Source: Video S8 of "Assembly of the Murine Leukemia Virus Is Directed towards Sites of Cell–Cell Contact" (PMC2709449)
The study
The authors use spinning disc confocal imaging of living cells (z-stacks over time) and single-particle tracking to follow individual particles of murine leukemia virus (MLV), a model retrovirus, in cocultures of virus-producing and uninfected target cells.

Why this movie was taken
It repeats the coculture experiment, mostly done with HEK293 producers, with a COS-1 producer cell and rat XC target cells. Red is Gag-YFP, the labelled viral structural protein, diffuse in the producer cell and punctate in particles. Green is CFP: by the paper's general protocol, the MLV receptor mCAT1-CFP in target cells and dynamin2-CFP, used as a contact marker, in the producer; this caption does not restate the labels. Left panel: red only; right panel: red and green merged, same field. A clock is printed (h:min:s, from 00:00:00); frame interval not given here; no scale bar visible. Played at 5 frames/s. The final frame appears to be an overlay of all frames (its clock digits are superimposed), not a time point.

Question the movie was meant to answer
Where do new Gag puncta appear on the producer cell relative to the target cell, and what happens to them over time?

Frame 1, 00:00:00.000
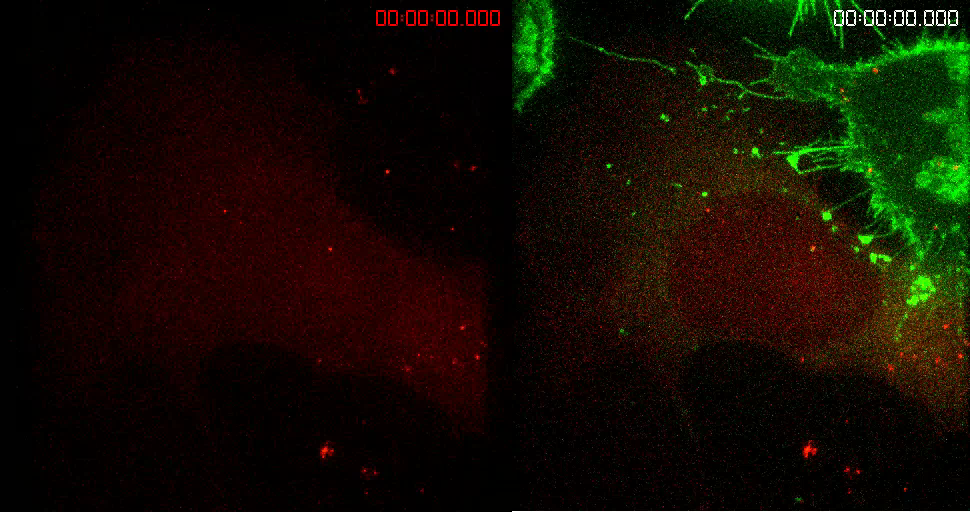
A virus-producing COS-1 cell is touching an XC target cell, and the contact is in place before much Gag has gathered there. The producer makes Gag-YFP in its cytosol. In retroviruses generally, Gag reaches the inner face of the plasma membrane by its myristoylated end, and a few thousand copies assemble into a bud that ESCRT proteins cut free. Diffuse signal is therefore the unassembled pool, and a punctum is probably an assembling or finished particle.

The diffuse pool fills the broad, flat producer, whose probable nucleus is a rounded area ringed by faint CFP, perhaps dynamin2. The brightly CFP-labelled cell is presumably the target: mCAT1 would explain its strong surface, spiky margin and internal pool, likely secretory or endosomal membrane. Its thin protrusions reach the producer and end in bright knobs and triangular patches along the producer's edge, probably receptor-rich adhesions held by viral Env. Dynamin2 could contribute but need not, since a companion coculture without dynamin2-CFP shows similar patches at its contact. A second CFP-labelled cell beyond the producer also sends a thin protrusion over it.

Gag puncta are still sparse: a few over the producer, more in its extension beside the target, and some on or in the target, probably particles released earlier. The brightest Gag clumps lie outside the producer, beyond the margin away from the target, so they also predate the movie. The bright patches have little punctate Gag, so new assembly there should stand out. The test is whether puncta arise at these contacts or form elsewhere and move in.

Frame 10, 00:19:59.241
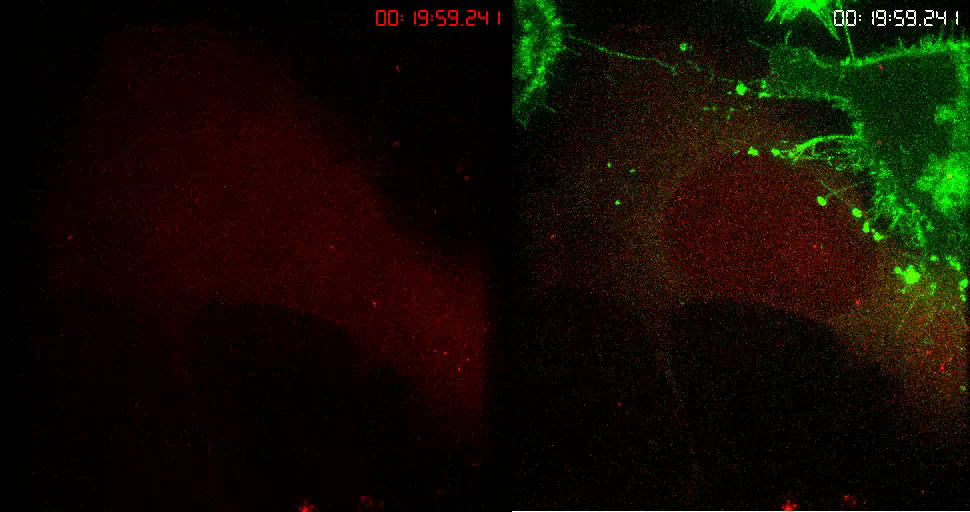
The contact is being remodelled, but Gag assembly has not yet turned toward it. The target's thin protrusions bend and regroup into an arched bundle, while the knobs along the producer's edge persist, some still tethered by fine filaments. That fits tips anchored to the producer, probably by Env–receptor binding, while actin reshapes the shafts behind them. The large cluster beside the producer's extension breaks up and then compacts again, and new knobs appear near the long protrusion from about 13 min. The producer's nucleus and far margin shift toward the target, leaving a thin trailing strand, so the cell body may be moving or contracting toward the contact.

Diffuse Gag persists, yet puncta stay few and scattered, mostly in the extension, with no clear build-up on the knobs. Since single retroviral particles assemble within minutes in other systems, contact alone seems insufficient here; perhaps Gag is still too scarce or the site immature. Puncta over the target have thinned out, through movement, uptake, loss of focus or bleaching.

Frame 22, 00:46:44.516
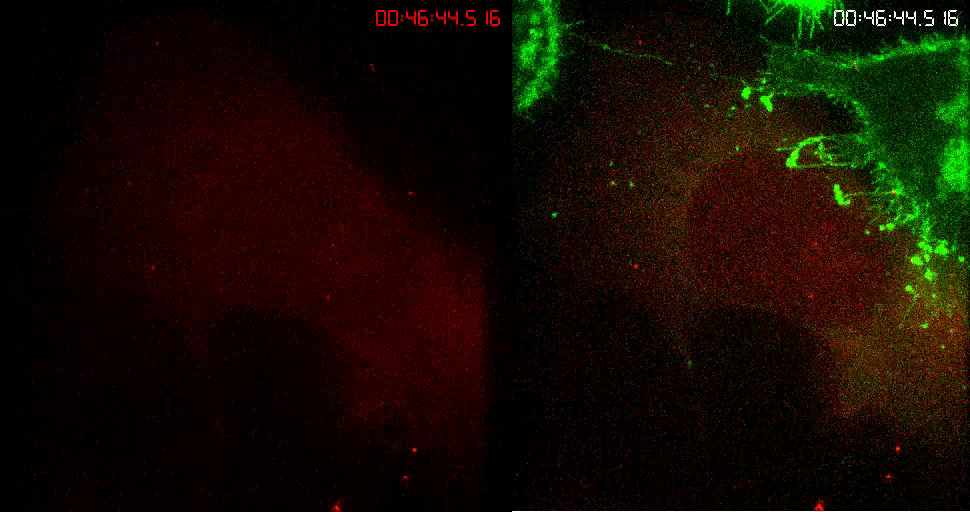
The contact matures in shape, but Gag assembly still does not concentrate there. Target protrusions and their tips draw together: knobs along the producer's edge slide beside the nucleus and coalesce, one set joining the arched bundle to close a loop by about 38-42 min. Near the extension, the big cluster breaks into smaller knobs closer to the target. This fits adhesions that stay bound to the producer yet move in its membrane as actin pulls the shafts, though producer movement could contribute.

The producer keeps remodelling: its nucleus shifts slightly toward the target, the trailing strand shortens, and from about 38 min the extension spreads into the neighbouring gap.

Gag puncta thin out in the extension despite ample diffuse Gag, by release, loss of focus or bleaching. Two over the nuclear region persist, one almost stationary. From about 38 min a punctum sits on the target's fringe and stays through 47 min, moving slightly; this could be a particle held at the contact, but its assembly there was not seen.

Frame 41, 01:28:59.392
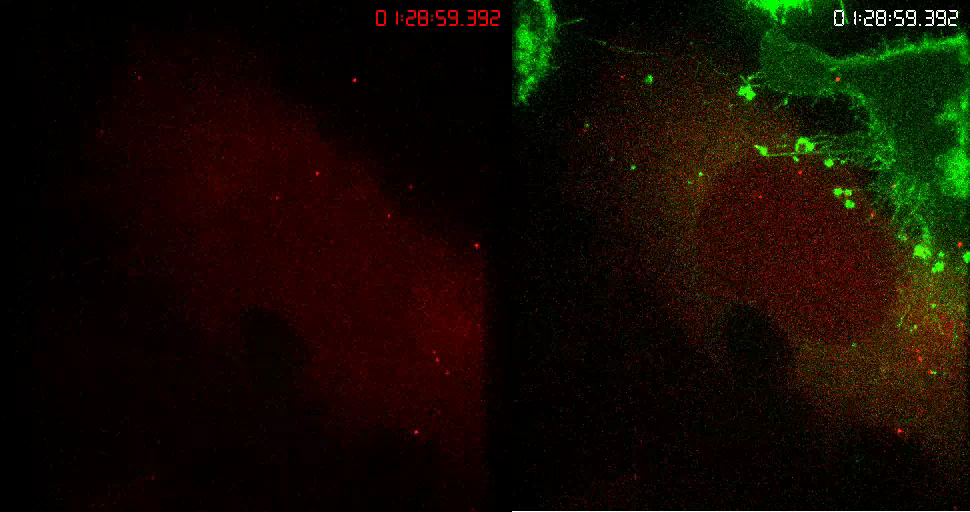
The contact now gains new Gag particles: three puncta appear at or beside the target's tips and brighten gradually almost in place, as assembling particles should, so my earlier idea that the site was inactive fails. One grows beside the long protrusion's knobs from about 51 to 60 min, a second on the producer just beside the protrusion bundle from about 58 to 67 min, and a third on a knob near the extension from about 71 to 83 min. Each rises over about 9-12 min and then levels off; for comparison, single HIV-1 particles are 90% complete within about 9 min [PMC3386619]. Entry into focus would more likely be abrupt, but is not excluded.

Their fates differ. The first moves onto the target's arm after about 63 min, quickly at first and three to four times more slowly after 67 min. Probably its Env is bound to receptor and drawn by retrograde actin flow, which carries MLV along mCAT1-bearing filopodia in other cultures [PMC2777510]. The second stays put. The third shifts slightly toward the target and lies clear of its knob by 89 min. The fringe punctum from 38 min is still held there.

Meanwhile the loop of protrusions collapses and several knobs lose visible tethers, perhaps severed, while the producer spreads to narrow its gap. Brief puncta also appear in the extension, so Gag puncta are not confined to knobs.

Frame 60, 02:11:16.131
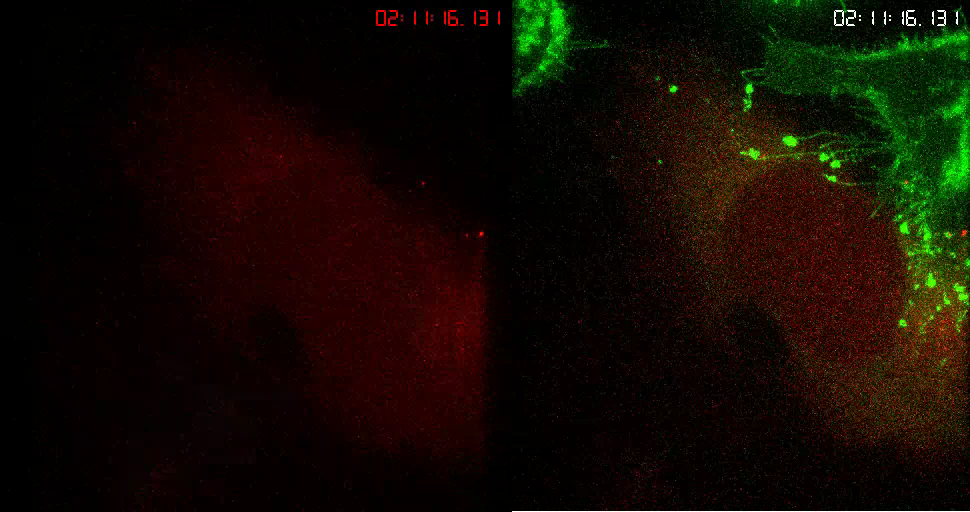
Gag particles now persist mainly at the target's border. The punctum that grew on the knob beside the extension keeps its brightness through this interval and creeps onto the target's edge. A second joins it at about 107 min and a third by about 113 min, and at least two remain at 131 min. The newcomers appear within a frame or two, so delivery is as likely as assembly for them. The fringe punctum barely moves, as expected for a particle held by Env and receptor. The particle on the target's arm stays bright and slows until about 109 min, then dims and is last seen at about 125 min. Because other particles hold their brightness meanwhile, simple bleaching is a poor explanation; uptake or movement out of focus remains possible.

The punctum beside the protrusion bundle meets a different fate. It is steady until about 96 min, then moves away from the bundle, farther over the producer's nuclear region, and is gone by 105 min. It therefore isn't seen passing to the target; release or movement along the producer's surface are possible. Bright puncta in the extension become rare, but two fainter ones appear over the nuclear region at about 105 min, away from knobs, and one stays almost stationary.

The target multiplies its knobs beside and over the extension, probably making this the most active contact, as the producer's nucleus shifts toward it. One untethered knob appears over the nuclear region and later vanishes, perhaps severed target membrane.

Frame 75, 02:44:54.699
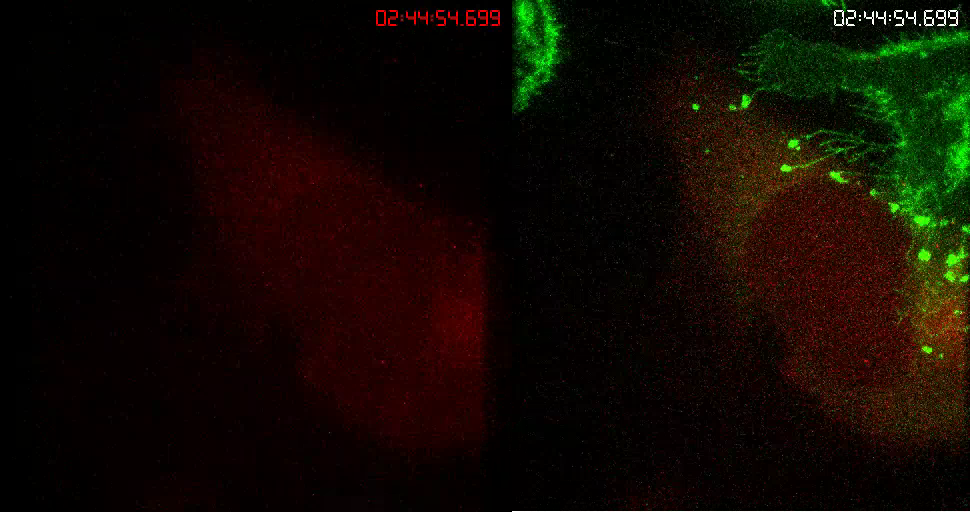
The contact consolidates, while its Gag particles move along the target's border or fade. The many small knobs beside the extension merge into fewer, larger ones, and by about 134 min some line the producer's nuclear edge; two knobs by the bundle had fused by about 142 min. Adhesions bound by Env and receptor could coalesce this way as membrane and actin draw them together, so fewer knobs need not mean less contact.

The producer withdraws its far margin and its notch fills. A small knob with no visible tether travels toward the target with that margin, suggesting it is stuck to the producer's surface.

The brightest member of the Gag group, which grew on the knob and had held its brightness for about an hour, reaches the limit of view at the target's edge by about 143 min, so its loss need not mean uptake. Fainter members remain on the target's edge and are only traces by 165 min. The fringe punctum is still held but falls to about half its brightness. Diffuse Gag tightens into a brighter patch beside the nucleus near the contact, perhaps a perinuclear membrane pool, while a lone punctum appears in the producer away from the knobs. Gag supply therefore persists, without clear new assembly at the contact in this interval.

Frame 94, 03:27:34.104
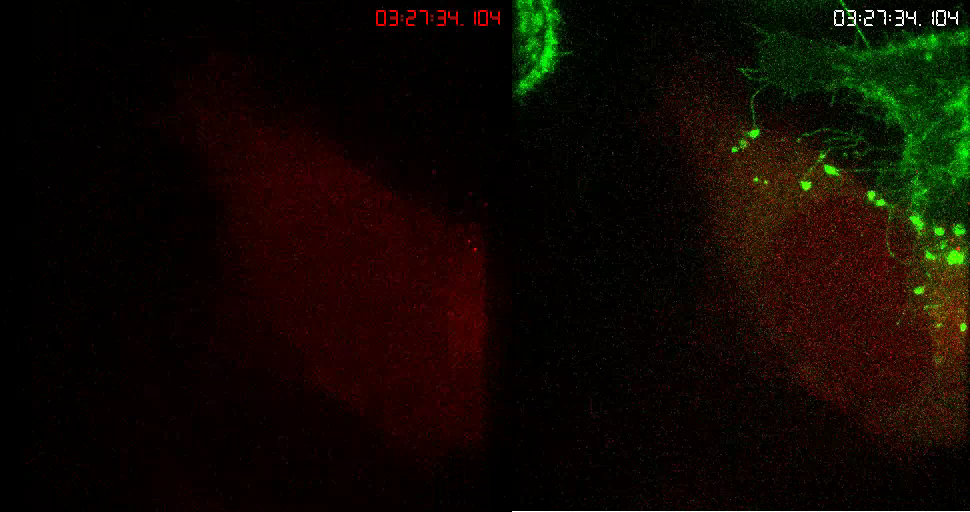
Gag particles return to the densest contact, beside the producer's nucleus, and are seen crossing to its target side. One punctum brightens among the knobs from about 165 to 174 min, too gradually for a sudden arrival, then lies at the target's border near the limit of view by about 187 min. A second appears on the producer's side of the largest knob at about 190 min and advances into it. A third brightens within the same knob from about 197 to 203 min. By 207 min both have come out on the target-facing side. Their continuous paths mean these two particles pass the adhesion, as Env bound to receptor would allow. The second was already moving as it brightened, and the third may have been hidden by the first frames of that passage, so local assembly is possible but not shown for either. The fringe punctum, now faint, also creeps toward the target's body, still apparently held.

The producer draws in its far margin as its nucleus shifts. The knob on the long protrusion is carried away from the target's arm, and its filament lengthens rather than detaching. This strengthens the idea that target tips are anchored to the producer. Three knobs by the bundle become two by about 178 min, and a new thin protrusion reaches over the nuclear edge by 187 min, so the target is still adding contact.

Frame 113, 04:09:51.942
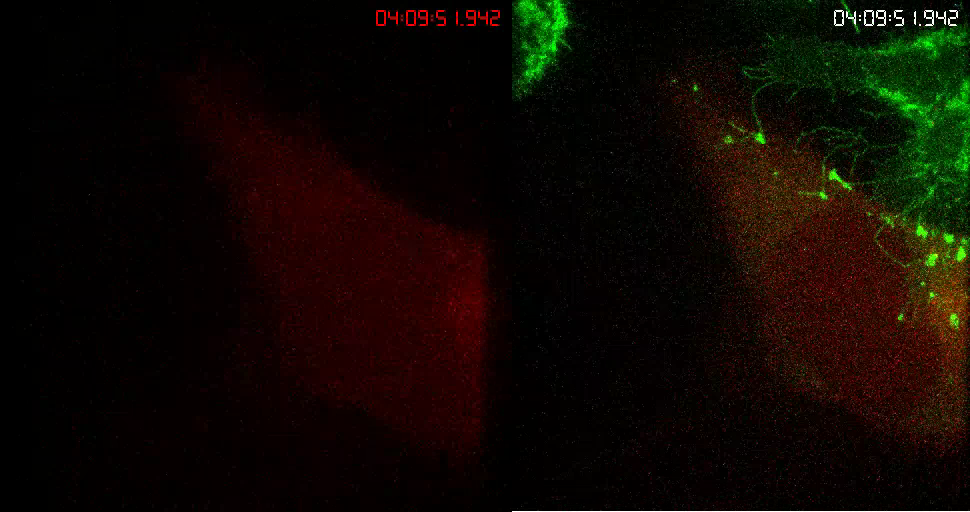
The two Gag particles that crossed the dense contact now move along the target's edge, with no clear replacement behind them. Both can be followed continuously after 207 min, progressively farther onto the target: one until about 232-235 min, and the other to the limit of view at about 237 min. None is clear there by 243-250 min. Such steady movement fits Env bound to receptor and drawn by the target's actin. Because the contact runs out of the field, they probably left view rather than being destroyed or bleached, at least in one case. The fringe punctum, faint and intermittent by now, is probably last seen at about 243 min, more than three hours after it appeared. It therefore stayed on the target for a long time without rapid transport or uptake. Diffuse Gag persists beside the nucleus, so loss of supply does not explain the pause.

The target's adhesions loosen as well as fuse. Two knobs on the nuclear edge become one by about 214 min, which shrinks and fragments by 250 min, and the bundle's knobs draw out into branched filaments lying over the producer. The long protrusion keeps its anchor. A small untethered knob sits near the producer's far tip from 214 min, perhaps severed target membrane, while the producer's outer margin draws inward.

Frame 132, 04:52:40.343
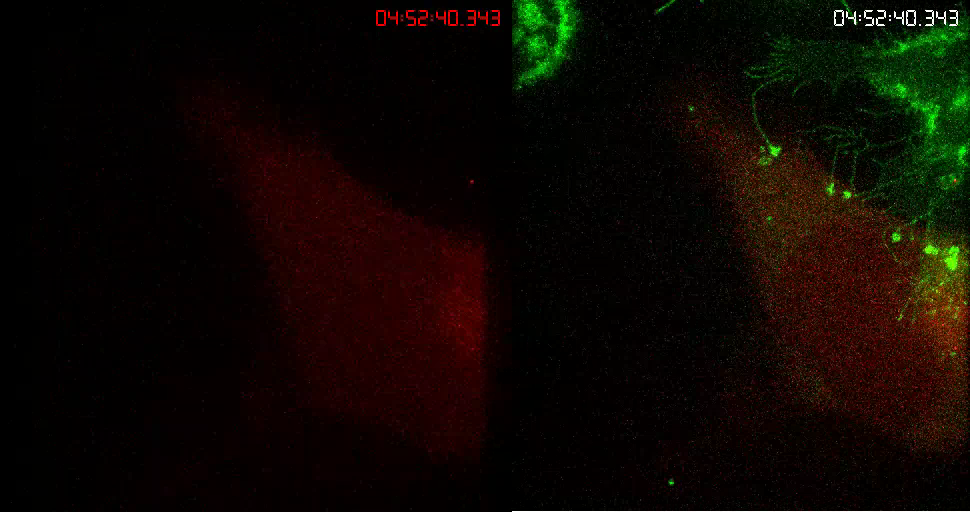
The contact now gives its clearest full record of one Gag particle, from appearance at an adhesion to travel on the target. A faint punctum emerges by a knob at the nuclear edge at about 250 min and brightens over some 9 min, reaching a plateau by 259 min. That pace fits assembly at the adhesion, although it shifts slightly while brightening and could have been partly hidden by the knob. It stays among the knobs through 263 min. By 268-272 min it is on the target's side, and from about 275 min it moves steadily along a CFP-labelled filament onto the target's body through 293 min. The uninterrupted path shows a single particle, probably with Env bound to receptor and carried by retrograde actin flow. A CFP ring lies beside it at 293 min, but uptake is not shown. A second punctum in the producer near these knobs at 272 min is gone by 279 min.

The target's knobs there coalesce into a large mass, with filaments fanning over the producer by 286 min, so adhesion consolidates again. The bundle's patch splits into two knobs on separate shafts, while a CFP ring near the producer's far tip moves up to the long protrusion's anchor, probably carried on the producer's surface.

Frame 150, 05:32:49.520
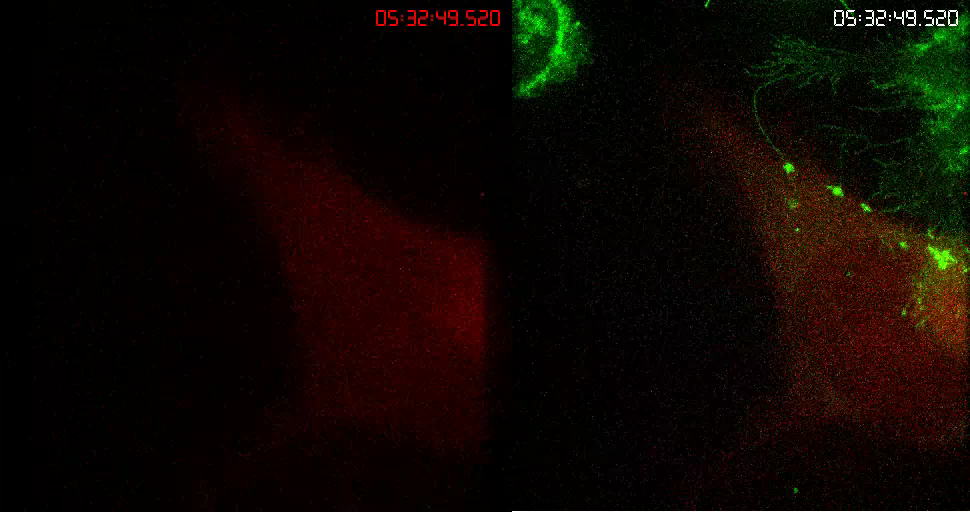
The target carries its Gag particle out of view, and no new Gag is seen joining the contact. The punctum moves farther onto the target's body and reaches the limit of view at about 304 min, still near its earlier brightness. A punctum then enters view from about 308 min, closer to the contact, settles by 313 min and dims while nearly stationary. It could be the same particle returning or a second one held by receptor; its identity cannot be settled. Either way, Gag remains on the target's surface region rather than in the producer. With diffuse Gag still abundant, supply seems unlikely to limit assembly.

Adhesion keeps consolidating: the target's separate knobs at the producer's nuclear edge fuse into one mass by about 313 min. Its fan over the producer partly retracts, gathering into small knobs that fragment or fade after 319 min, perhaps cut from their filaments.

The producer draws in its far margin, and its anchored knobs slide toward the dense contact, lengthening the long protrusion. An untethered knob travels from the producer's far tip toward that anchor, slowly and then faster, consistent with surface flow carrying stuck target membrane.

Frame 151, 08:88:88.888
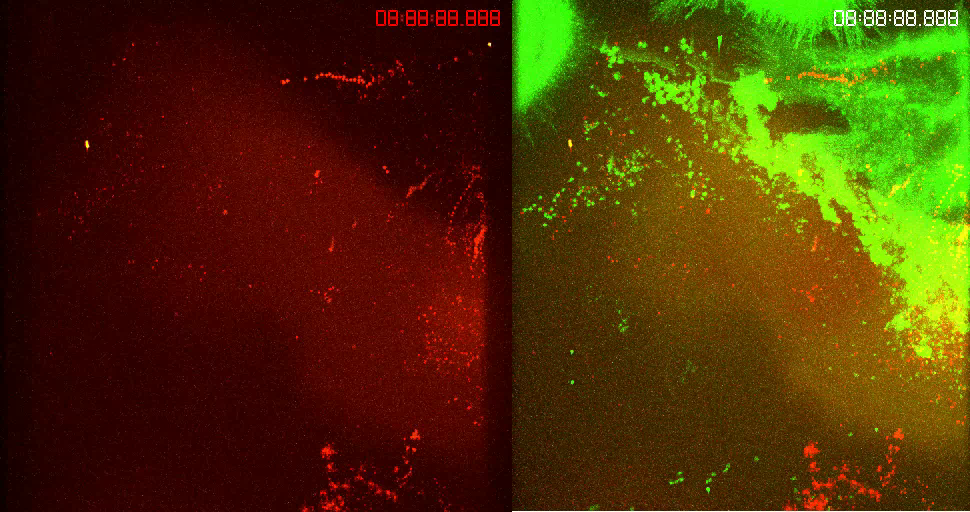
The summed record shows Gag particles handed along the target's surface, and it places most of the lasting paths at this contact. This frame overlays the whole movie, so it shows paths rather than a new state, and one slow particle can leave many dots.

On the target's arm, Gag leaves a beaded path, with wider gaps near the contact and tighter beads farther on. This supports the earlier fast-then-slow transport, probably of particles bound to receptor and drawn by actin flow. A shorter path marks the particle long held on the fringe, and others run from the dense contact onto the target, including the transfer after 250 min. The scattered dots in the producer's extension come mostly from brief puncta in the first 100 min or so, so Gag also appeared a little away from the knobs.

The target's knobs sweep out an almost continuous band along the producer's border, with separate trails over the producer's far tip, consistent with adhesions and detached membrane moving on its surface.

Strong Gag paths also lie by the producer's lower margin, far from this contact. They date from the first 100 min or so and trace drifting clumps and puncta, some already outside the cell at 0 min. They are thus better explained by released material than by assembly there. The overlay cannot show growth, so the case for assembly at the contact rests on puncta seen brightening in place.

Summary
The target cell holds the virus-producing cell through thin protrusions, probably by receptor–Env binding, and Gag particles appear at this contact and travel along it. Contact exists at 0 min, when the producer has abundant diffuse Gag but few puncta. Over the first 47 min the target's bright tips slide and fuse while puncta stay sparse at them; one lodges on the target's fringe at 38 min and is held for over three hours.

Between 51 and 83 min three puncta brighten gradually at or beside the target's tips. One moves onto the target's arm, one creeps onto the target's border and reaches the limit of view by about 143 min, and one moves away over the producer and is lost by 105 min. From 165 min puncta return to the dense contact; two cross the largest knob by 207 min and move along the target's edge. The clearest transfer runs from 250 to 304 min: a punctum brightens among the knobs, then travels along a target filament until it leaves view, probably carried by actin flow while bound to receptor.

The producer first spreads, until about 47 min. It then draws in its far margin as its nucleus moves toward the dense contact, while adhesions merge into fewer, larger masses by about 313 min.

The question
The movie largely answers it, on few particles. New, lasting puncta arise mostly at the contact: of ten bright ones that appear during the movie and can be followed for about half an hour or more, eight start within about a knob's width of CFP-labelled contact or target membrane, although such zones cover less than a fifth of the producer's visible area. The count depends on detection limits. Four of these brighten over roughly 9-12 min beside or on adhesions (51–60, 58–67, 71–83 and 250–259 min), the pace expected for particle assembly; HIV-1 needs about 9 min [PMC3386619]. Others, including the fringe punctum, appear too abruptly to separate assembly from arrival. Briefer or fainter puncta also form away from knobs, in the extension and over the nucleus. The strong lower paths in the overlay come from drifting clumps and puncta, some already outside the producer at 0 min, so they aren't evidence of assembly there.

Their fate is clearer: several move onto the target (63–125, 190–237 and 264–304 min), where they slow, persist, fade or leave view. Not all do, since the one by the bundle moved away from the contact. Uptake and infection are not shown.

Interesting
1. CFP knobs lose visible tethers yet travel over the producer (89, 165 and 293 min). They could be target membrane torn off by strong Env–receptor adhesion, or producer dynamin2 structures. A companion coculture without dynamin2-CFP also has CFP patches at the contact, so mCAT1 alone can label such structures. Confidence is moderate for movement, low to moderate for target origin. Separate colours for receptor and dynamin2, plus Env-deficient producers, would test this.

2. The producer's nucleus and far margin shift toward the dense contact between about 47 and 165 min, and the far margin keeps retracting to the end. Adhesion may pull or polarize the cell, though ordinary migration could do the same. Confidence is high for the shift, low for the cause. Compare receptor-negative targets and inhibit myosin II.

3. Diffuse Gag beside the nucleus near the contact is already about 1.7 times as bright as the producer's typical level at 0 min and reaches about twice that level by 165 min. The producer may gather Gag or Gag-bearing membrane there, or that region may simply be thicker. Confidence is low for active gathering. Normalize Gag to a cytosolic volume marker, co-label endosomes and Golgi, and test Gag that cannot bind membrane.

